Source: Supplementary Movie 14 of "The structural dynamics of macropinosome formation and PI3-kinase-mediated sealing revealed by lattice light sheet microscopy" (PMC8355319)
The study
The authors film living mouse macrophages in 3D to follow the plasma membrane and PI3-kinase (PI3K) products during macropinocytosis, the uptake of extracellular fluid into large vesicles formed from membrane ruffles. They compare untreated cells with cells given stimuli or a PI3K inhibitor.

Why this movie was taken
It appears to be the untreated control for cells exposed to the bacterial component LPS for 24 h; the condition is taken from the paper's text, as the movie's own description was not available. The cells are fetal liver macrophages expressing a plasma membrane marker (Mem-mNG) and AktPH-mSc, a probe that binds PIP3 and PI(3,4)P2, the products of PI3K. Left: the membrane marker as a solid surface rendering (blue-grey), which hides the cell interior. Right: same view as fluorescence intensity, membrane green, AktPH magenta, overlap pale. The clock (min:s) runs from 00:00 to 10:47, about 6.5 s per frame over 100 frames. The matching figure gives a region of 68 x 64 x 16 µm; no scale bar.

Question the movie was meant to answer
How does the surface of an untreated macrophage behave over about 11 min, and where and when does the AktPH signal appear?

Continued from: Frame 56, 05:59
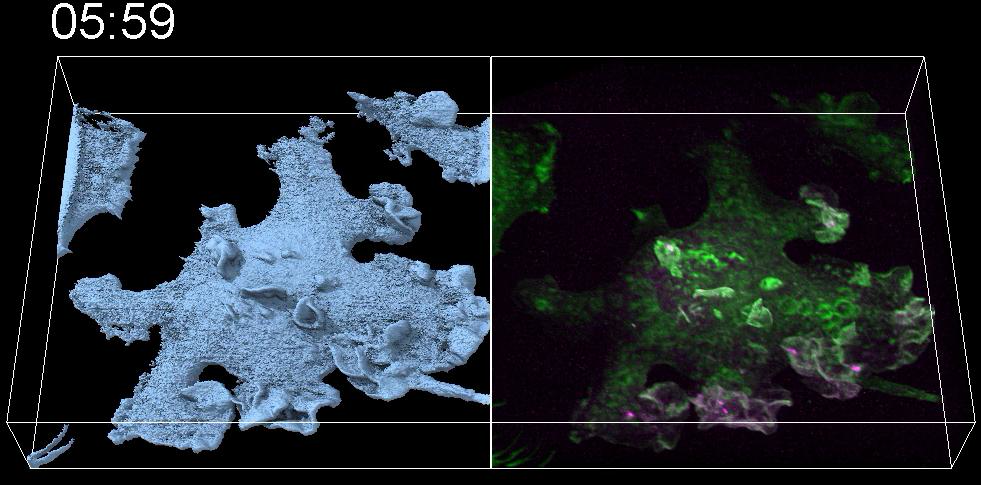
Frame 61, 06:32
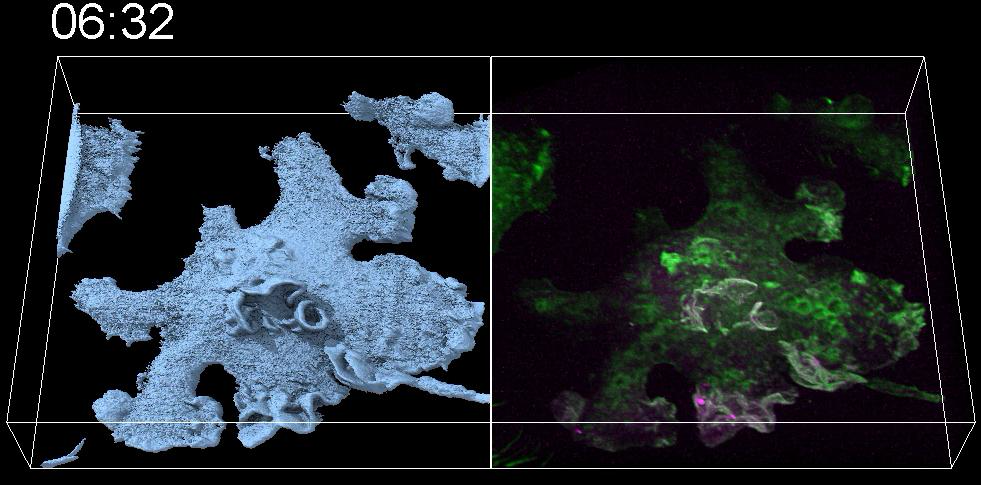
The macrophage is assembling a large dorsal enclosure from separate ruffles. The thin blade rises and arches from about 06:12, while short creases opposite it grow into a second wall, so by 06:32 the two flank a wide hollow. AktPH lines these walls, most clearly in the low creases at 06:06 before they become tall, but forms no compact spot. PI3K signalling therefore accompanies or slightly precedes wall growth here. The neighbouring cup keeps a round, thickened rim and its mouth widens rather than closing, so a complete ring does not commit it to sealing; AktPH along its wall rises only slightly by 06:32.

On the right-hand lobe's lower margin, the walls draw into a long, two-lipped trough. Its AktPH spots shift, with one bright at 06:19, and only a weak remnant is left at 06:32 while the trough is still open. They may mark small vesicles or tight folds, but not closure of the whole trough.

A spot appears on the lower-middle lobe at 06:06, is brightest near 06:12 and persists as its margin pleats, with a second beside it from 06:25. The left dorsal knob flattens and loses AktPH but stays rich in membrane marker. The AktPH-negative vesicles persist.

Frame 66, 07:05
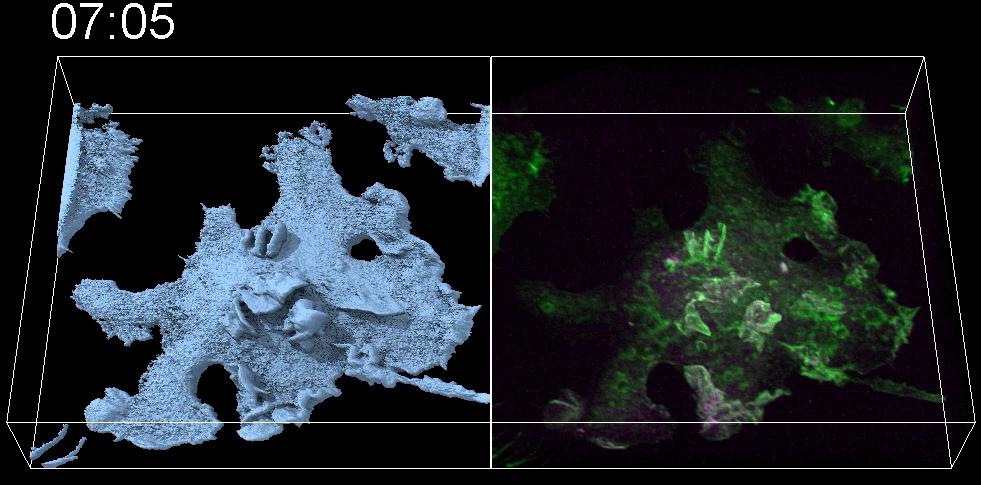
The macrophage closes the mouth of the dorsal cup without a strong PI3K signal. Its round mouth narrows to a triangle by 06:45 and a notch by 06:58, and is gone by 07:05, so the widening I noted was temporary. AktPH on the folded walls rises modestly by 06:38-06:45 but stays diffuse, with no compact spot. Sealing and collapse both remain possible, and a delayed pulse could still follow. In the enclosure beside it, one wall leans over the hollow without joining the other.

Actin probably drives the new ruffles: three parallel blades rise on the left dorsal surface from about 06:38, rich in membrane marker with little AktPH of their own, although a compact spot appears beside their bases at 07:05. A long ridge grows on the right-hand lobe. That lobe's marginal trough collapses to small folds after 06:52.

In the lower-middle lobe, AktPH spots give way to broader signal as a tall sheet rises from 06:45. The short lobe extends to meet the right-hand lobe by about 06:52, enclosing a gap too large to be a typical macropinosome; an AktPH spot appears near it only at 07:05.

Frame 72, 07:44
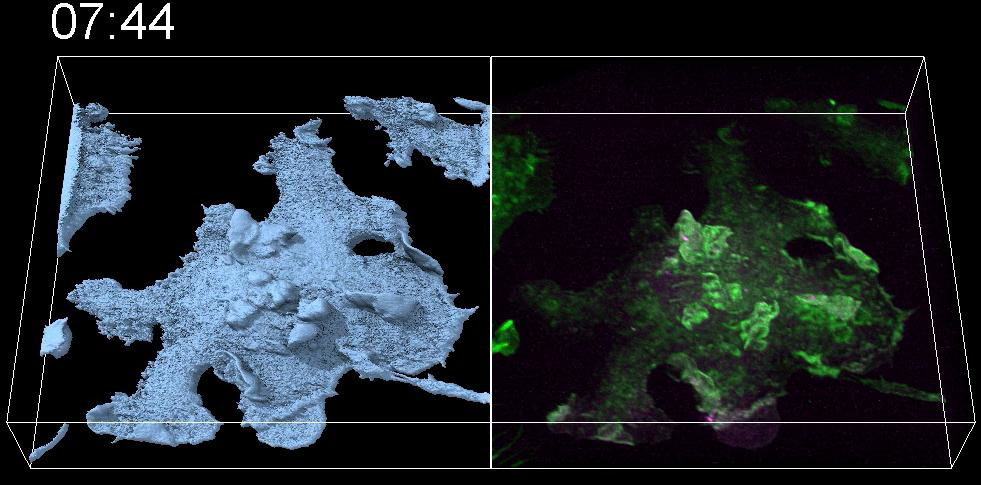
The macrophage folds its left dorsal blades together while dismantling the central enclosure without a clear PI3K pulse. A compact AktPH spot beside the blades' bases brightens to 07:18 while the blades are still separate, then fades by 07:37. The blades broaden and join into a crumpled cluster by about 07:31, and a second spot stands out within it at 07:44. PI3K signalling thus concentrates near this site both before and after folding; a small cup or a tight fold could explain either spot.

The enclosure's walls break into low knobs, and the neighbouring cup shrinks to two mounds. Neither gains a compact AktPH spot, so collapse now looks more likely than a delayed pulse after sealing, at least for the enclosure. The right-hand lobe's long ridge rises as paired folds, then broadens and leans over by 07:44 with diffuse AktPH, perhaps trapping fluid beneath it.

In the lower-middle lobe, an AktPH spot bright by 07:18 persists as the tip swells smoothly from 07:37. The swelling's hazy AktPH and weak membrane marker suggest cytosolic probe. Beside the large gap, the earlier spot fades while the margin spreads, then folds upright.

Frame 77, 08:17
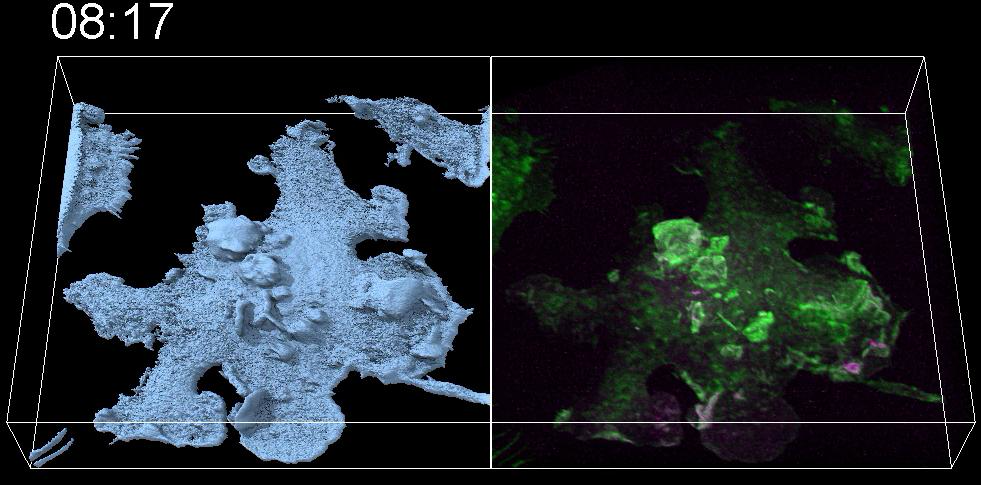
The macrophage turns its folded left dorsal cluster into a broad, rounded cap while PI3K products there disperse. The cluster's compact AktPH spots fade by about 08:10 as its ruffle widens, leaving weak, diffuse signal over a membrane-rich dome. Lipid concentration preceded this expansion, so the spot may have marked a tight fold feeding a growing ruffle rather than a closing cup; the hidden interior leaves both possible.

In the central remnants, an AktPH spot appears at 07:57 and peaks at about 08:04 before a low knob extends thin, curved walls around a hollow by 08:17, when the spot has faded. PI3K signalling precedes wall growth here and may promote it through actin assembly, but the order alone does not show a cause. On the right-hand lobe's lower margin, spots appear among rising folds at 08:10 and brighten.

The large gap opens outward by about 08:10 as the short lobe separates, confirming that it was not taken up. The lower-middle lobe loses its spot by 07:57 and spreads into a smooth, rounded margin with hazy, probably cytosolic AktPH, then raises an AktPH-positive flap beside it.

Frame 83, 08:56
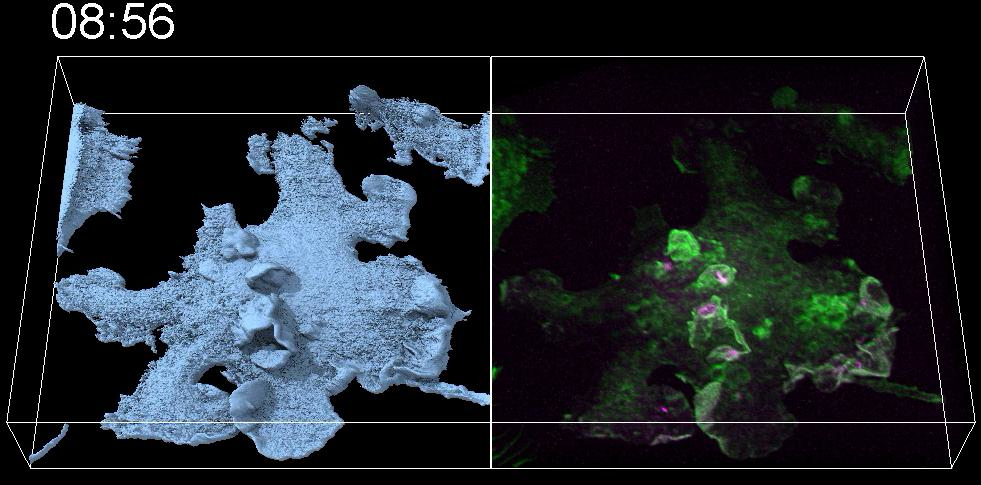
The macrophage builds two dorsal cups that, unlike most earlier ones, gain strong PI3K signal. Beside the left dorsal dome, a crumpled mound opens into a lipped, oval cup by 08:30. Small AktPH spots there strengthen to a bright patch by 08:43-08:49, and the patch persists, dimmer, at 08:56 as the hollow becomes shallower beneath a leaning rim. Cup shape thus precedes peak lipid signal, as expected near closure, though sealing is not visible.

In front, the thin walls thicken and rise to flank a deep hollow, with a separate flap across its mouth. AktPH lines these walls and concentrates on the flap from 08:30 and at the back from 08:49, as a rounded body, while the hollow is still open. These patches cannot mark closure of the whole enclosure, but a smaller cup at the base of its wall is possible.

The left dome shrinks to a membrane-rich knob with little AktPH, favouring a resorbed ruffle, although a small spot lies at its outer side from 08:36. On the right-hand lobe, the leaning ridge flattens and AktPH-positive sheets rise along the margin, where a compact spot peaks at 08:23. On the lower-middle lobe, the flap widens into a rounded sheet with only diffuse AktPH.

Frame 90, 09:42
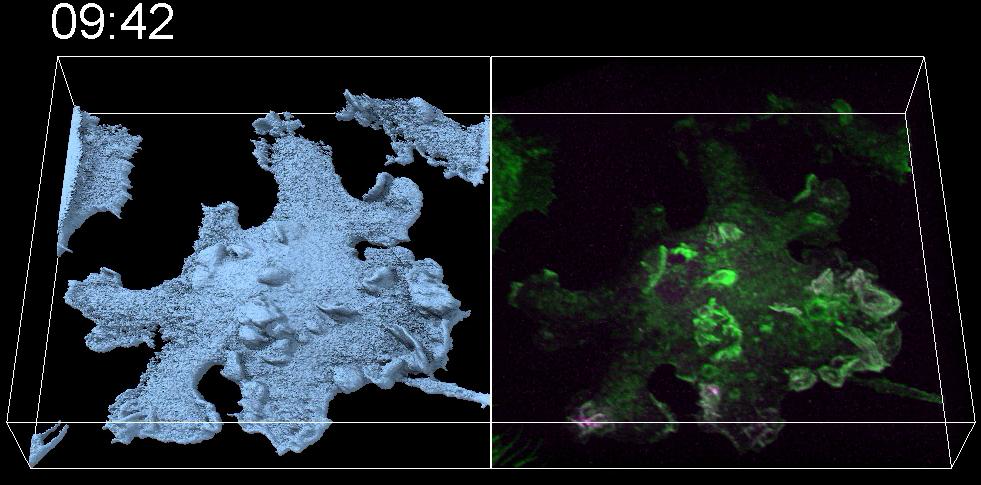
The macrophage loses PI3K products from both dorsal cups before their walls come down. AktPH in the oval cup dims by 09:02 and is nearly gone by 09:09, and the cup shrinks to a smooth, membrane-rich knob by 09:22. This weakens my reading of that patch as a sign of closure, although a sealed vesicle quickly losing its lipids could look the same. In the larger enclosure, AktPH fades by about 09:22 while the hollow is still open; the walls then buckle inward and crumple by 09:42. Falling PI3K signalling may have withdrawn support for actin, but the order alone does not prove cause, and small pockets of fluid could be trapped in the folds.

Activity moves outward. On the right-hand lobe, a thin blade already stands by 09:09 and curved marginal walls follow, with AktPH spread along them. The short lobe meets the right-hand lobe again by about 09:15, and the gap they enclose shrinks through 09:42. The lower-left lobe gains a bright AktPH patch as its margin ruffles, and the lower-middle lobe gains one by 09:35 where its rounded flap has subsided, so signal there follows collapse, perhaps in a tight fold or small vesicle.

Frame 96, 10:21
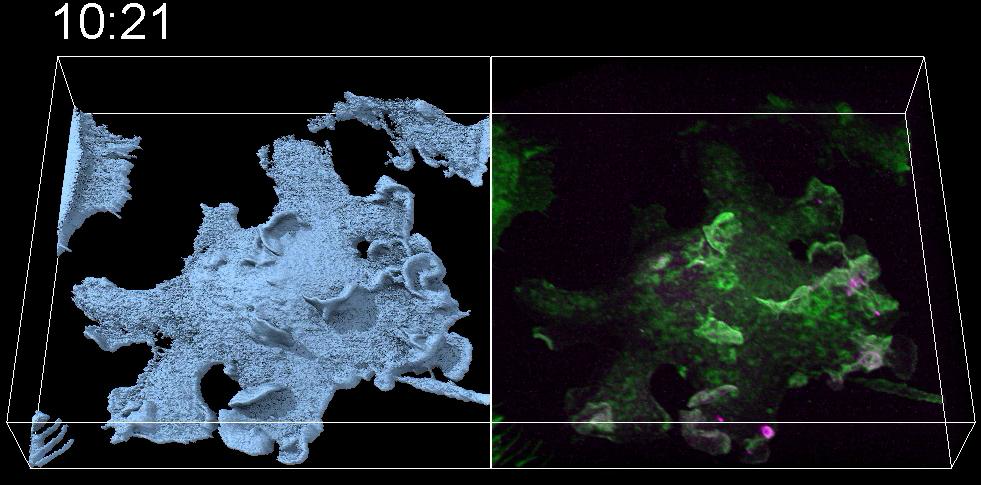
The macrophage forms its clearest candidate macropinosome so far on the right-hand lobe's lower margin. Two upright blades curve toward each other from 09:48 and join into a ring by 10:01; its mouth narrows and is gone by 10:14. AktPH appears there faintly at 09:48, forms a small ring by 10:01 while the mouth is still open, peaks at 10:08, outlasts the mouth's disappearance, then has mostly faded by 10:21. PI3K signalling therefore builds during the final narrowing, and rapid lipid loss afterward fits a sealed vesicle, though sealing itself remains hidden.

At the lower-middle lobe's tip, an AktPH spot appears faintly at 10:01 and condenses into a compact, rounded signal in a small knob, brightest at 10:21, possibly another new macropinosome. The older patch nearby disperses as a broad flap rises.

Actin probably extends the dorsal sheets with less PI3K product: two ridges lengthen and nearly join across the right-hand lobe, and a ruffle above the cell centre curls into an open cup, both weakly AktPH-positive. The gap between the short and right-hand lobes shrinks until 10:08, then begins to widen. The lower-left patch fades.

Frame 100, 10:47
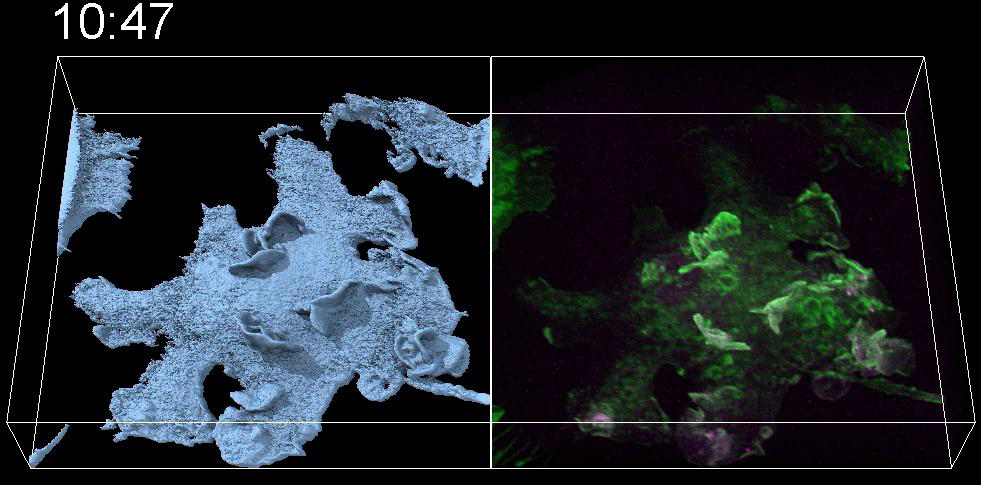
The macrophage ends the movie still raising dorsal sheets with little PI3K product, while its brightest AktPH signals fade at the margins. Above the cell centre, the cup's wall stays open as a new blade rises beside it from 10:27 and broadens into a flap. The two other central ridges also grow taller, all rich in membrane marker.

At the lower-middle lobe's tip, the compact AktPH signal dims by 10:34 and is gone by 10:40, as its knob blends into a smooth swelling. That half-minute life fits a macropinosome losing its lipids, or a small cup relaxing. At the right-hand lobe's far end, AktPH brightens until 10:34 as the large curled ruffle flattens, then fades, so signal here accompanies collapse. On the lower margin, folds form a multi-walled rosette with only diffuse AktPH, while a compact patch returns in the lower-left lobe. The gap between the short and right-hand lobes widens again, so this second gap is not taken up either by the end of the movie.

Overall, this untreated cell sustains ruffling throughout, with brief, local PI3K signals that can precede, accompany or follow folding. The AktPH probe dims across the whole cell over the movie, probably by bleaching, so weak late signals need caution.

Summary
This untreated macrophage keeps its lobes spread while rebuilding ruffles over minutes. Actin, not imaged here, probably drives thin sheets that fold into cups or subside. PI3K products, reported by AktPH, appear locally and briefly, as expected if synthesis is quickly followed by breakdown. At the right-hand lobe's base, AktPH spread over a rounded bulge, widest at 01:25, and was gone by 01:38; at its far end, a row of round AktPH bodies appeared one after another from 01:38 and faded by 02:43. A dorsal cup formed at about 01:05, walled itself into a ring by 01:57 and lost its mouth by 02:43 with weak AktPH; AktPH gathered there from 02:56 in two neighbouring spots, each lasting about 45 s. Dorsal ruffles crowded the centre by 04:54 and sank by 05:27, while AktPH-positive walls rose around a deep hollow on the lower-middle lobe. New dorsal cups followed, two gaining strong AktPH around 08:43-08:56 before losing it and crumpling by 09:42. The clearest candidate macropinosome formed at the right-hand lobe's margin: AktPH appeared at 09:48 and outlined a ring by 10:01, the mouth vanished by 10:14 and the signal had mostly faded by 10:21. Dorsal sheets were still rising at 10:47.

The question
The movie answers partly. It clearly shows that an untreated macrophage ruffles throughout, on its dorsal surface and lobe ends, and that AktPH is patchy, usually lasting seconds to about a minute. The strongest patches lie mostly in folded marginal ruffles (00:00, 02:17), with occasional dorsal ones (08:43). Timing varies: signal preceded wall growth at 07:57-08:17, accompanied it at 05:00-05:27, built during narrowing at 09:48-10:14, followed loss of a mouth at 02:43-03:03 and accompanied flattening at 10:21-10:34. The movie does not show which cups sealed, because the surface hides the interior and no fluid tracer marks uptake. AktPH fluorescence across the cell falls by about a third from start to end, while the membrane marker falls much less; bleaching is the likely cause, so early and late brightness cannot be compared directly. One cell, without its LPS-treated partner, cannot show an LPS effect.

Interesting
First, several dorsal cups narrowed and lost their mouths with little AktPH (02:17-02:43, 06:45-07:05), and only the first gained a compact pulse afterward. Cup shaping may need only modest PI3K product, or these cups may have collapsed unsealed. In other macrophages PI3K inhibition blocks cup closure but not cup formation, and AktPH peaks over a minute after a ruffle rounds into a cup (PMC4310286), so a late pulse is expected where cups seal. I am confident of the weak signal, not the outcome; fluid dextran, an actin reporter and acute PI3K inhibition would test this.

Second, AktPH-negative membrane rings clustered in the right-hand lobe's base for minutes (02:17, 04:54). They are probably vesicles, perhaps older macropinosomes held near a site of frequent ruffling; their origin is uncertain. A dextran pulse-chase with Rab5, Rab7 and LAMP1 markers would identify them.

Third, some margins swelled smoothly, with hazy AktPH and weak membrane marker (lower-left lobe, 03:22; lower-middle lobe, 07:44). They could be bleb-like, pressure-driven protrusions filled with cytosolic probe. My confidence is low to moderate; a lipid-binding-dead PH probe, actin imaging and myosin II inhibition would separate this from thin, actin-driven lamellae.

